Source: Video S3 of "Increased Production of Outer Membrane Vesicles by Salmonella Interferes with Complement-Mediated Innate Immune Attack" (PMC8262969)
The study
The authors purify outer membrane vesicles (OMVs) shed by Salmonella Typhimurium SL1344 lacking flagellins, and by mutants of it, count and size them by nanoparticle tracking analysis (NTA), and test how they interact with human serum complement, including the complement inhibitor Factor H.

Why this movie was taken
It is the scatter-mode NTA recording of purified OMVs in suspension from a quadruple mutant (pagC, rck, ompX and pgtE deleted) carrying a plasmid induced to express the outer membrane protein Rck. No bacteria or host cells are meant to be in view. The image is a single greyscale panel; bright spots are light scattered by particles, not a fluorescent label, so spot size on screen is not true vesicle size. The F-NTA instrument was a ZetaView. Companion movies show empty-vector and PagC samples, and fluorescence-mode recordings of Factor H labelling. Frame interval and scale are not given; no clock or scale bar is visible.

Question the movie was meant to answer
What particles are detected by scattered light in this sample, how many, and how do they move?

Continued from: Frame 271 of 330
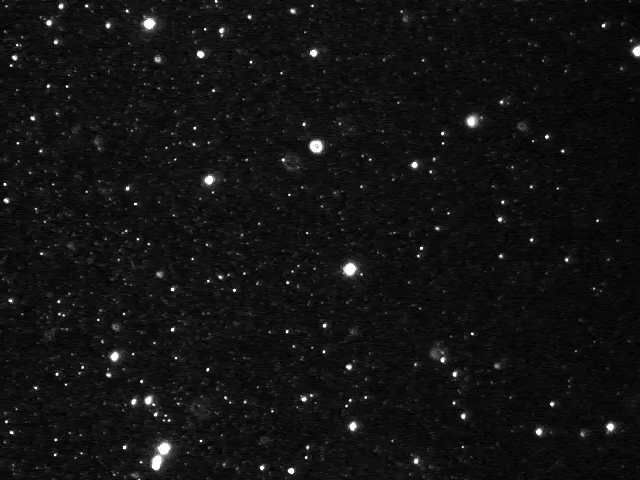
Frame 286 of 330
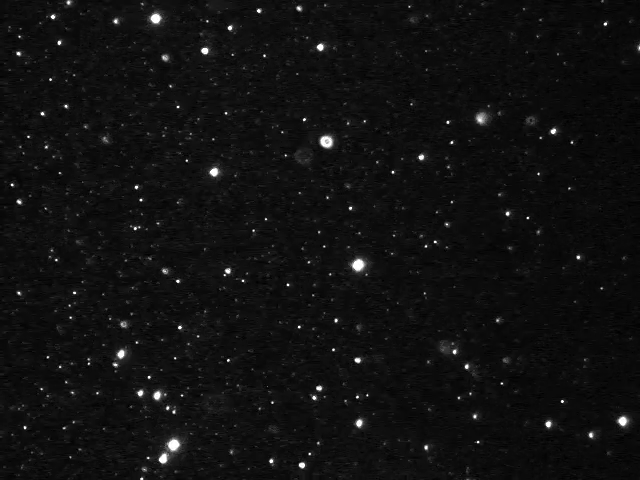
The tenth population of suspended particles, presumably mostly vesicles, drifts slowly together through frame 285, then travels about one and a half times as far between frames 285 and 286 as in the previous fourteen frames. This tenth mid-block jump again fits a scheduled pause. Sideways travel tends to be larger on one side, but nearby bright bodies also differ, so depth-dependent flow and diffusion probably both contribute.

The saturated pair is really a row of three at first, because its lower body is elongated, with two lobes in line. Across the jump the inner lobe largely fades, probably a third particle leaving focus, and the remaining two stand more clearly apart and tilt by several degrees, their centres having separated by about a tenth since frame 271. That argues against one rigid aggregate, though loose attachment remains possible. A small point beside a faint ring moves steadily away before the jump, and another close pair turns from side by side to nearly stacked across it, both consistent with independent diffusion.

One bright body gradually spreads into a dimmer disc, probably leaving focus. Fewer faint points are visible after the jump, recalling the earlier losses of detection.

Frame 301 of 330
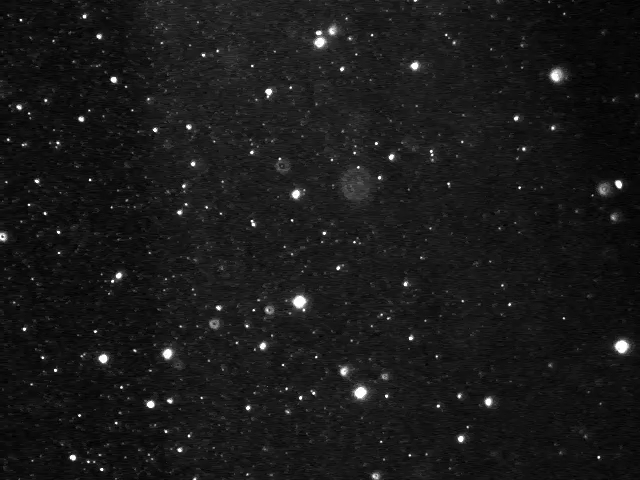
The tenth population of suspended particles, presumably mostly vesicles, drifts slowly through frame 299 without a second jump. Some bright bodies hardly move sideways while others travel clearly farther, so diffusion and depth-dependent flow remain plausible contributors. One small stacked pair closes slightly, then widens, as independent diffusion allows. The remnant of the inner lobe disappears from the saturated pair by about frame 290, and the two remaining bodies, now compact, part a little further. They therefore look less and less like one aggregate. A broad disc fades while the sharp point beside it persists and edges away, supporting separate particles at different depths.

By frame 301 an eleventh population has replaced them, as expected for eleven positions of 30 frames. It again mixes abundant faint points with about a dozen strong bodies, and includes a close trio and a broad, mottled disc, probably a large defocused particle. A diffuse band across the sample is probably stray scatter rather than concentrated vesicles; its lower contrast could hide the weakest ones.

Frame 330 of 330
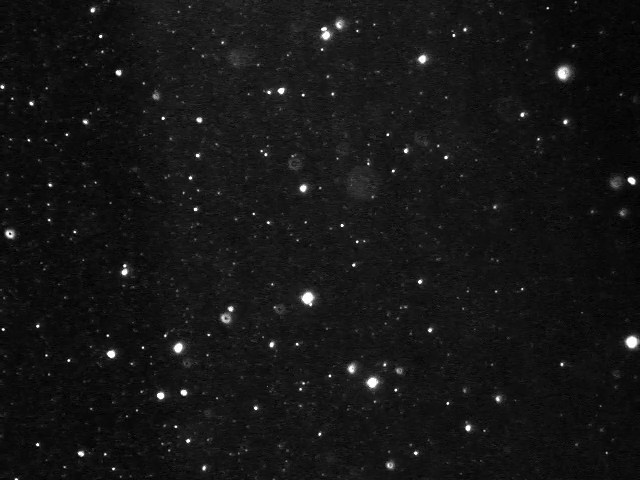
The eleventh and last population of suspended particles, presumably mostly vesicles, drifts slowly through frame 315, shifts more than twice as far in the single step to frame 316 as in the previous fourteen, then creeps on as before. This mid-block jump, the eleventh in eleven positions, again fits an unrecorded pause, which also gives diffusion time to rearrange neighbours. Shared drift is now weakest, about a fifth of its speed at the fourth position. A satellite circles one bright body gradually, from below to beside it before the jump and above it by frame 330, and a stack of small points rearranges across the jump, as independent particles would. The close trio persists, though its smallest member draws nearer the brightest; attachment remains unresolved.

One ring brightens after the jump while another fades and a new disc appears, probably through movement in depth. Fewer faint points remain visible through frame 330, probably from altered focus or illumination rather than vesicle loss.

Across eleven positions, scatter thus shows hundreds of faint particles and sparse strong ones. Once drift is removed, their mean-square displacement grows about in proportion to time, as Brownian motion requires, and the saturated bodies diffuse at least ten times more slowly than the faintest points, so they are mostly larger. No swimming is evident. Scatter gives no calibrated count here and cannot confirm Rck.

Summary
Salmonella sheds outer membrane vesicles by budding its outer membrane. Once purified they are non-living spheres, moved only by liquid flow and by water molecules striking them. The particles here are presumably mostly such vesicles, although scatter cannot tell vesicles from other particles of similar size (PMC12281464). Eleven populations appear in turn, replaced at frames 31, 61, 91 and every 30 frames to 301, most simply by the instrument changing sampling position. Each mixes hundreds of faint points with about 13 to 26 scatterers that saturate the detector, a few of them very large. Within each, particles drift slowly together while small neighbours rearrange independently. In every population, including the first, one larger step falls between its 15th and 16th frames (15–16, 45–46 and so on to 315–316). Drift and diffusion both advance in it by roughly 15 to 40 frames' worth, so it marks an unrecorded pause rather than a surge of flow. The empty-vector and PagC recordings show the same schedule, so these events belong to the measurement, not to Rck. Shared drift is fastest at the fourth position and falls about fivefold by the last; it is often up to about a third greater sideways on one side of the field. Particles brighten, fade or become rings as they change depth. Nothing shows growth, fusion or swimming.

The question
The movie answers the question partly. Which particles: a well-dispersed mixture of many weak scatterers and sparse strong ones, seen at all eleven positions (frames 1, 91, 166, 241 and 330 are examples). How many: about 450 to 750 scatterers stand clear of the background when each position first appears, but no concentration follows without the imaged volume and dilution. Within each position the count falls by about 10 to 35 per cent as the background and the same particles dim, and it is lower on one side, so it depends on detection. How they move: shared drift plus individual diffusion, clearest at frames 91–119 and 256–269. After drift is removed, mean-square displacement rises about in proportion to time, and diffusion slows steadily with brightness, by at least tenfold from faintest to saturated, so brighter particles are on average larger. Without a scale or frame interval, absolute diffusion coefficients and sizes cannot be calculated. Vesicle identity, Rck content and Factor H binding are not shown.

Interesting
1. Bright close pairs recur, for example at frames 166 and 241, but resolvable close pairs are about as frequent as random placement predicts, here and in the empty-vector recording. The recording therefore gives no sign that Rck-bearing vesicles adhere, although particles already stuck together would appear as one spot. Confidence is moderate for resolvable pairs and low for unresolved ones. Cryo-electron microscopy, with and without Rck, would settle it.

2. Strong scatterers are sparse and vary between positions, while faint points occur throughout. Their slow diffusion makes them mostly large bodies: large vesicles, aggregates, lysis debris, or perhaps outer-inner membrane vesicles, which other Gram-negative pathogens release (PMC4291224). The size difference is well supported, the origin is not. Density-gradient fractionation, electron microscopy and inner-membrane or cytoplasmic markers would separate these options.

3. The faint majority may include non-vesicular material, such as lipopolysaccharide or protein aggregates, which would inflate counts used to compare strains. This is a guess. At one brightness threshold the PagC recording shows more points than this one and the empty vector mostly fewer, but their background levels differ, so dilution or camera settings could explain it. Counting before and after detergent, beside a membrane dye, a buffer blank and an anti-Rck label, would show which fraction is membranous and whether Rck is spread evenly among vesicles.

